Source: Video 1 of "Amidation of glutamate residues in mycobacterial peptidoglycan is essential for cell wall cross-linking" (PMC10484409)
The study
The authors work on the MurT-GatD enzyme complex, which amidates D-glutamate in peptidoglycan precursors, in Mycobacterium smegmatis. They use fluorescent protein fusions, fluorescent cell wall probes, gene knockdown and time-lapse microscopy.

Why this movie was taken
It follows the position of MurT during growth. M. smegmatis mc2 155 carrying MurT-rseGFP (green) was labelled with TADA (red), a fluorescent D-amino acid that is incorporated into peptidoglycan; labelling lasted 30 min. Where green and red overlap, the display is yellow. Grey is probably the transmitted-light image. Cells grow in a microfluidic device with flowing 7H9 medium, imaged with a 100x objective every 10 min. Single panel; the clock is in hours:minutes, 00:30 to 20:40 in the usable frames. The scale bar is unlabelled, probably 5 µm as in the matching figure.

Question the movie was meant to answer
Where are the MurT-rseGFP and TADA signals in the cells, and how do their positions relate as the cells grow?

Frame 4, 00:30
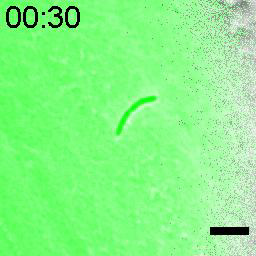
Mycobacterium smegmatis is a rod that builds new wall mainly near its poles, usually faster at the old pole than at the one created by the last division, and builds a septum to divide. The building block, lipid II, is finished on the cytoplasmic face of the membrane and flipped outward for crosslinking. In other bacteria, MurT and GatD amidate D-glutamate in this precursor: GatD releases ammonia from glutamine and MurT uses ATP to attach it. Amidation generally makes the stem peptide a better substrate for crosslinking enzymes. The experiment asks whether MurT-rseGFP gathers where wall is being made or stays elsewhere in the cytoplasm. TADA incorporated during the 30 min label marks peptidoglycan, and if it is not replenished, later growth should leave the marked wall behind as unlabelled material is inserted.

At this point a single curved rod, about 7 µm along its arc if the bar is 5 µm, shows no visible constriction, so it has probably not begun to pinch in for division. MurT-rseGFP signal appears along its whole length without a clear polar or septal focus, and no TADA is discernible. The very high background in the MurT channel could hide both local MurT enrichment and weak TADA, so neither pattern is settled yet.

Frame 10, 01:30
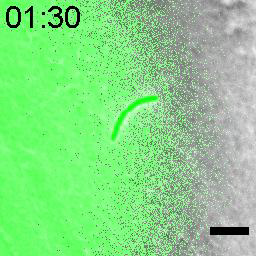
The rod is elongating as a single cell: its arc lengthens by roughly 20% in the hour, from about 7 to 8.5 µm if the bar is 5 µm, with no visible constriction. The whole field drifts meanwhile, which makes one tip look as if it leads; relative to fixed marks in the surroundings, each pole advances by about 0.7 µm. Both poles are therefore growing at similar rates. Mycobacterial growth is polar, and the old pole usually leads in M. smegmatis, but this cell shows no clear leader yet, so the old pole cannot be told from the new one. A long cell approaching division could have let its newer pole catch up: other work describes a slow phase at new poles followed by a switch to fast growth (PMC6978421).

The background in the MurT channel is receding and has become patchy around the pole on the clearer side, yet that tip stays solidly bright. This supports MurT-rseGFP signal coming from the cell itself, at least there, rather than from the background. Saturation still hides any enrichment at the growing poles, and no TADA is discernible, so the relation between MurT and marked wall remains open.

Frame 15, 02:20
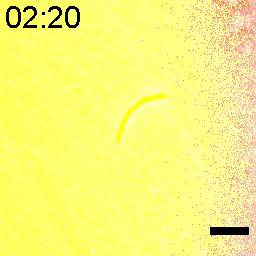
The rod is still elongating without dividing: its arc grows from about 8.5 to roughly 9.5 µm in 50 min if the bar is 5 µm, with no visible constriction. Once field drift is allowed for, each pole again advances by about 0.5 µm. Equal advance at both ends fits wall insertion at two active poles; insertion along the whole sidewall would give the same tip movement and is not yet excluded.

Strong signal in the TADA channel floods almost the whole field by 01:40 and is still there, far beyond the cell. This is probably free TADA in the flowing medium, available for incorporation into peptidoglycan. The MurT-channel background jumps back to near saturation in the same frame, so the dye itself may spill into that channel, or the change of medium may add background there. The cell's apparent MurT–TADA overlap is therefore not evidence of colocalization: both channels are nearly saturated and the cell stands out at least partly by being darker in transmitted light. Incorporated TADA should become readable once free dye washes away.

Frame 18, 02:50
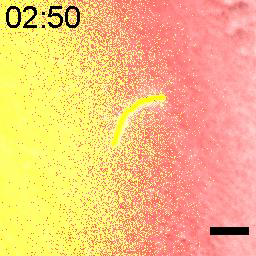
MurT-rseGFP now stands out as signal from the cell itself, reaching into both poles. The background in its channel has fallen away around the pole on the clearer side, yet that tip stays strongly bright, as it did at 01:30 when the clearing first reached it. This fits an enzyme spread through much of the cytoplasm, where its lipid-linked substrate is made. Saturation still prevents ranking poles against sidewall, so local enrichment is not excluded, and spill-over from the free dye could add to the signal.

The rod keeps elongating, adding about 5% to its roughly 9.5 µm arc in 30 min (if the bar is 5 µm), with no visible constriction. More of this is at the clearer-side pole, which advances about 0.3 µm, than at the other, where the gain is near the limit of measurement; the field's drift accounts for the tips' apparent shift and slip.

The TADA background has stayed high for over an hour since it appeared at 01:40, longer than the 30 min label. Dye probably lingers in the chamber after its supply stops, though saturation hides any early decline. Wall-incorporated TADA cannot yet be distinguished from it.

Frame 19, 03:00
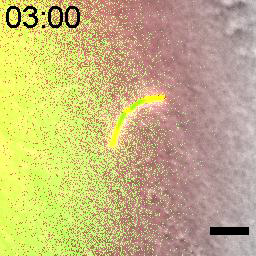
The rod's wall labelling is becoming readable because free TADA is washing out: its background falls sharply in 10 min, while TADA stays on the cell. The retained dye is uneven. It overlaps MurT-rseGFP along both pole-proximal stretches, is weaker in two segments between them, and rises again in a short band near mid-length. The polar stretches fit concentrated peptidoglycan metabolism at both ends during labelling, in line with the similar advance of the two poles before and early in labelling. In M. smegmatis, dyes of this family enter the wall mainly by exchange outside the membrane, through L,D-transpeptidases (PMC6191288), so TADA marks where wall is being worked on and does not trace the precursor that MurT modifies. The central band may be early septal synthesis, since no constriction is visible, but local wall remodelling could also produce it.

MurT-rseGFP continues through the TADA-poor segments, so MurT is not confined to the most heavily labelled wall. Saturation still hides differences in its abundance, and the lower TADA there does not mean none was incorporated. Cell length barely changes in these 10 min, so the new pattern reflects dye clearance, not fresh growth.

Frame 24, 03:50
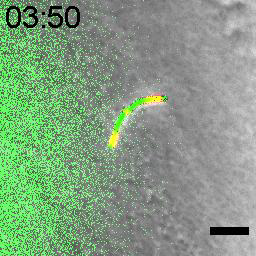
The rod is now extending from both poles, as shown by the marked wall being left behind the tips. By 03:30 a TADA-poor end appears beyond the labelled stretch at the pole on the clearer side, and by 03:50 this cap is longer (roughly 0.5 µm if the bar is 5 µm) than the one just emerging at the other pole (0.1–0.2 µm). The distance between the outer edges of the two labelled stretches stays at about 10 µm meanwhile, so the new length lies beyond them. This is what unlabelled peptidoglycan added at the tips after dye washout would produce, and it argues against insertion along the sidewall. The clearer-side pole is now the faster, perhaps the old pole.

The labelled stretches also shrink from their inner edges, which insertion at the tips cannot explain; residual dye clearance, bleaching or wall turnover could. The narrow mid-length band persists without visible constriction, so early septal synthesis remains possible.

MurT-rseGFP fills the TADA-poor segments, whereas the clearer-side tip looks dim and speckled. That suggests no strong MurT enrichment at the newest wall, although lower background there may contribute to the dimness.

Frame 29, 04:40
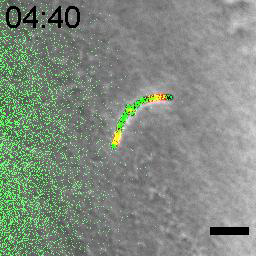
The rod is making or remodelling something at mid-length that looks increasingly like a division site. Around the narrow TADA band, the MurT-rseGFP-containing profile now spreads past both sides of the cell, first as slight flares by 04:20 and more clearly by 04:40, with no visible constriction. A forming septum with MurT nearby could do this, but so could a local swelling of the wall. Signal blur could also exaggerate the width, so MurT recruitment there is only a possibility.

Both poles keep inserting unlabelled wall. The TADA-poor cap at the clearer-side pole lengthens to about 0.8 µm (if the bar is 5 µm), and the cap at the other pole reaches about 0.5 µm. Each tip advances by about 0.3 µm and the rod lengthens by about 6%, while the outer edges of the marked stretches stay about 10 µm apart, so nearly all this growth is at the tips. TADA in the older polar stretches becomes patchier, as expected from bleaching or wall turnover.

MurT-rseGFP looks speckled through much of the rod as the background falls, so background contributed to its earlier solid brightness. It still spans the whole cell, with no clear enrichment at the new tips.

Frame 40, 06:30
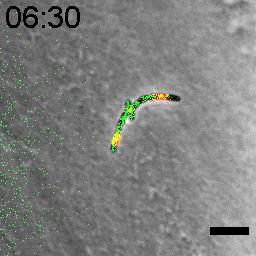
The single rod has probably become two daughters, each now elongating from the new pole made at the former division site as well as from its outer pole. The two flares at mid-length lengthen steadily into arms of roughly 1 µm (if the bar is 5 µm), one continuing each half of the cell, so the halves cross like an X as their new ends slide past each other. This makes local swelling unlikely and suggests separation was already under way by 04:20–04:40; true branching is less likely but not excluded. TADA remains at the crossing while the arms are TADA-poor, as expected if labelled septal wall was left behind by later growth.

The clearer-side outer cap reaches about 1.5 µm, still longer than the opposite one. MurT-rseGFP fills both new arms but almost vanishes from that cap, which argues against strong enrichment at this fast-growing tip. The falling, uneven background may exaggerate its absence, since the signal also thins elsewhere in the cells.

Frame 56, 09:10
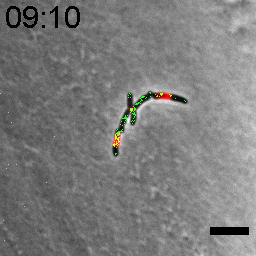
Both probable daughters are growing from both ends, with unlabelled wall added beyond the TADA-marked stretches. If the bar is 5 µm, the clearer-side outer cap reaches about 2 µm and the opposite cap about 1 µm. The two arms, the probable new poles, double to roughly 2 µm each. Meanwhile the polar TADA bands and the small patch at the crossing persist without following the tips, as expected of older, largely inert wall.

From about 08:40 the clearer-side daughter develops a sharp bend near its mid-length, and by 09:10 the other shows a slighter one. Mycobacterial daughters often separate by snapping into a V, so these may be next division sites, but simple buckling is also possible.

MurT-rseGFP thins to speckles as the background also fades, so background probably contributed to the filled arms at 06:30. The thinning is uneven: signal holds best over the TADA band of the daughter farther from the clearing and over the crossing patch, is sparse along the rest of both bodies, including the clearer-side band, and is absent from the clearer-side cap. MurT thus shows no enrichment at extending tips. Its overlap with TADA in two of three marked places could mean it lingers near older wall, but dye spilling into the MurT channel could lift these spots above the display cut-off.

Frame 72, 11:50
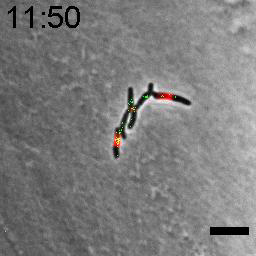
The two daughters have probably divided again, making four cells. From each bend a new arm emerges, first on the clearer-side daughter (a nub by about 10:00, about 1 µm by 11:50 if the bar is 5 µm), then on the other as a stub by about 10:30. Each arm continues the inner cell past the blunt end of its outer sister, repeating the first division and making simple buckling unlikely.

The arms carry no TADA, as expected of wall made after washout. The outer cells keep the large TADA bands while the inner pair keep only the patch at their crossing, so labelled wall is inherited in fixed blocks, not diluted evenly. Growth at older ends continues slowly: the clearer-side outer tip gains roughly 0.5 µm in 2 h 40 min, and the opposite outer tip less than half of that.

MurT-rseGFP dwindles to sparse speckles. The most persistent lie over the TADA band farther from the clearing, with a few at the crossing and in a small cluster within the clearer-side inner cell; the new arms and outer caps are almost empty. This gives no sign of accumulation at extending tips. Bleaching or dim signal could hide a diffuse pool, and dye spill-over could favour the marked wall.

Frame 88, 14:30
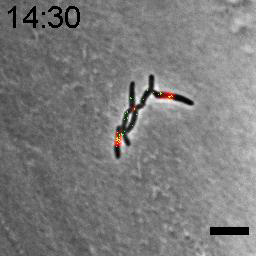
The four cells keep elongating, and the inner pair do most of it. The two arms from the second division roughly double, to about 2 µm on the clearer side and a little less on the other (if the bar is 5 µm). The inner cells' opposite poles, made at the first division, also advance by roughly 0.8 µm. The outer tips gain only about 0.1–0.2 µm, so the newest poles are not lagging as simple old-pole dominance predicts, although sliding could inflate the arms.

From about 13:40 the clearer-side inner cell kinks beside the crossing, while its lower end reaches the neighbouring cells. It may be buckling as it grows against them, or this may be an early division site; no new arm emerges.

TADA bands stay fixed in the outer cells and the crossing patch dims slightly, consistent with inert older wall. What little MurT-rseGFP signal remains lies mostly over the TADA band farther from the clearing, with rare speckles elsewhere; the growing arms and outer caps are empty. Such weak signal cannot exclude diffuse MurT in the arms, and dye spill-over at the marked band remains possible.

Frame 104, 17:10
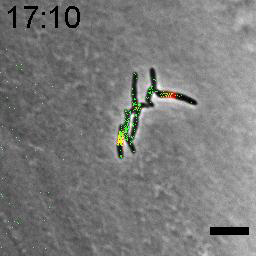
The clearer-side inner cell has probably begun to separate again. Its kink beside the crossing becomes a sharp corner with a short blunt end projecting past it from about 15:50, as at the earlier divisions, making the buckling proposed at 14:30 less likely as the sole cause. A second corner with a stub forms on the other side of the crossing. It could be another division, giving up to six cells, or bending in a crowded chain.

Inner cells keep growing, the longest free arm gaining about 1 µm (if the bar is 5 µm), while outer cells barely lengthen. Their TADA bands remain fixed; the crossing patch fades further.

MurT-rseGFP signal rises, clearly from 15:50. It is densest over the TADA band farther from the clearing, which it fills by 17:10, and reappears more sparsely along the inner bodies, at junctions and over part of the other band. The rise comes while TADA is steady or fading, so dye spill-over alone does not explain it, though it could still favour the marked wall. Overlap there does not imply active synthesis, since this wall is old. Background speckles also increase on the side away from the clearing, so higher expression is uncertain. The clearer-side outer cap stays empty.

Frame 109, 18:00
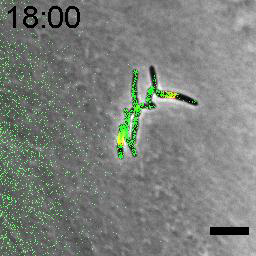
MurT-rseGFP signal is rising throughout the inner cells, filling bodies, junctions and the crossing, with the steepest increase after 17:40. It now also covers nearly all of the clearer-side TADA band, about a third of which was covered at 17:10. The band itself has not moved, so this fuller overlap reflects added MurT-channel signal over old wall, not renewed TADA incorporation or proven synthesis there. The two bands fill sooner than the inner bodies, which could mean more MurT there or a small contribution from the dye.

Background speckles climb at the same time and from the same side, and cells nearer that side brighten most. Higher MurT expression is therefore not established; rising background or stray light probably contributes. Still, the cells stand out sharply from their surroundings, consistent with MurT spread through the cytoplasm.

Inner cells keep growing: their free tips advance about 0.3–0.5 µm (if the bar is 5 µm), while outer tips barely move. One growing tip is filled with MurT signal but the clearer-side arm's stays nearly empty, as does the outer cap, again arguing against consistent tip enrichment. No further division is evident.

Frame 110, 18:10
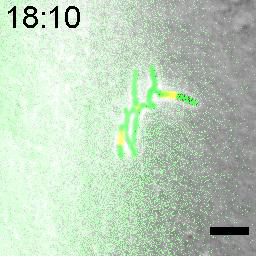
The cells hardly grow in these 10 min, and their tips and junctions stay in place, but MurT-channel signal jumps along all of them at once. A protein pool is unlikely to rise that fast, and the transmitted-light image brightens and loses contrast in the same step, so a change in imaging conditions, with added background, probably explains the jump rather than a burst of MurT synthesis.

The rise is still informative: the clearer-side arm fills and the long-empty outer cap becomes densely speckled, well above its immediate surroundings. MurT-rseGFP was therefore probably there all along, below the display cut-off, which fits a pool spread through the cytoplasm, although the cells' own fluorescence could contribute. Empty tips in the dim frames mean less MurT signal than in the bodies, not none; near-saturation now prevents ranking tips against cell bodies.

The TADA bands do not move or spread, and the crossing patch is distinct again. Old labelled wall evidently persisted there, so its fading was at least partly a matter of detection; nothing suggests new TADA incorporation.

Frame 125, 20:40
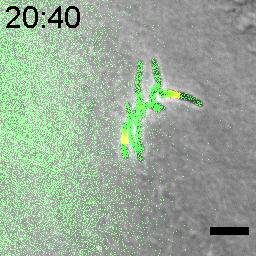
The inner cells have probably completed another division, making about six cells. The short stubs on both sides of the crossing each lengthen by roughly 0.7–0.9 µm (if the bar is 5 µm), after allowing for a small common drift. New arms growing from both corners, as in earlier rounds, make the bending suggested at 17:10 less likely. The two long free arms gain about 1 µm each, while the outer tips advance little, so extension remains concentrated in the inner cells.

TADA persists as two fixed bands and a faint crossing patch, consistent with old wall inherited in blocks.

MurT-rseGFP stays in all the cells although the background drops by 18:40 and remains low around the clearer-side cells, including their speckled outer cap. This strengthens the case for a broad cytoplasmic pool. As signal falls again, the outer cap and the free arms thin first while bodies and junctions stay filled, so MurT is not enriched at these tips; crowding or overlap may brighten the junctions. Both TADA bands are filled with MurT signal, but so are unmarked bodies, so at this near-saturated level the overlap cannot show whether MurT favours marked wall.

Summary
*M. smegmatis* lengthens by adding wall near its poles and divides through a septum. MurT-GatD amidates the precursor beforehand, inside the cell. One rod elongated at similar rates from both ends until free TADA flooded the field (01:40 to 02:50). At washout (03:00), marked wall remained along both polar stretches and in a narrow mid-length band. By 03:50, unlabelled caps lay beyond the polar stretches, so both poles were growing, the clearer-side one now faster. Flares at mid-length (04:20–04:40) became crossing arms by 06:30, probably two daughters. Similar arms suggest four cells by about 11:50 and six by 20:40, although septa were never resolved. The newer poles did most of the later growth. The main TADA bands stayed with the outer cells and a faint patch stayed at the first crossing, as expected of old wall inherited in blocks. MurT-rseGFP was detected throughout the cells when signal was strong; when weak, it was densest over the TADA band farther from the clearing and absent from tips. Its sudden rise at 18:10 came with a step in the transmitted light, so it was probably an imaging change.

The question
The movie answers this partly. TADA's position is clear: polar stretches and mid-length at 03:00, then fixed bands left behind growing tips (06:30, 17:10, 20:40). MurT-rseGFP is not confined to these sites: it spans the TADA-poor segments at 03:00 and occurs in all cells at 20:40. Nor is it concentrated at extending tips, where it is weakest in the dim frames. Between about 09:00 and 17:30, though, it lies mostly over the TADA band farther from the clearing, and at 09:10 over the crossing patch too. The overlap may mean MurT is more abundant in the older part of each cell, behind the growing caps, on top of a broad, probably cytoplasmic pool. Dye spill-over could add to it, since the MurT channel brightened as free TADA arrived, but cannot explain the rise after 15:50, when TADA was not rising. TADA also enters mainly by exchange outside the membrane (PMC6191288) and later reports old wall, so it cannot test coincidence with current precursor synthesis. Saturation, display cut-offs and uneven background leave modest enrichment and membrane association unresolved.

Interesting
First, the clearer-side outer pole adds about 1.5 µm of unlabelled cap in the 3.5 h to 06:30 but only about 1.5 µm more in the next 11.5 h (if the bar is 5 µm), while inner cells grow and divide. Companion movies of cells given two wall dyes, apparently without the fusion, reach dozens of cells by 20:40, so wall labelling alone is an unlikely cause; old-pole decline, light or the fusion may be. The slowing is fairly certain, its cause is not. Untagged cells under the same illumination, then pulses of two differently coloured D-amino acids, would separate these.

Second, the mid-length TADA band at 03:00 precedes the flares there by over an hour. It may mark early septal synthesis; reported timings put daughter separation about an hour after septation begins (PMC5596344). I am moderately confident; imaging a divisome marker such as FtsZ or Wag31 with TADA in many cells would test it.

Third, sister ends repeatedly slide past each other while remaining close, forming crosses. Residual wall or envelope contacts may tether them, or confinement may hold them together. Separation itself is inferred, so confidence is low. Membrane dye, electron microscopy and deletion of septal hydrolases such as RipA would help.

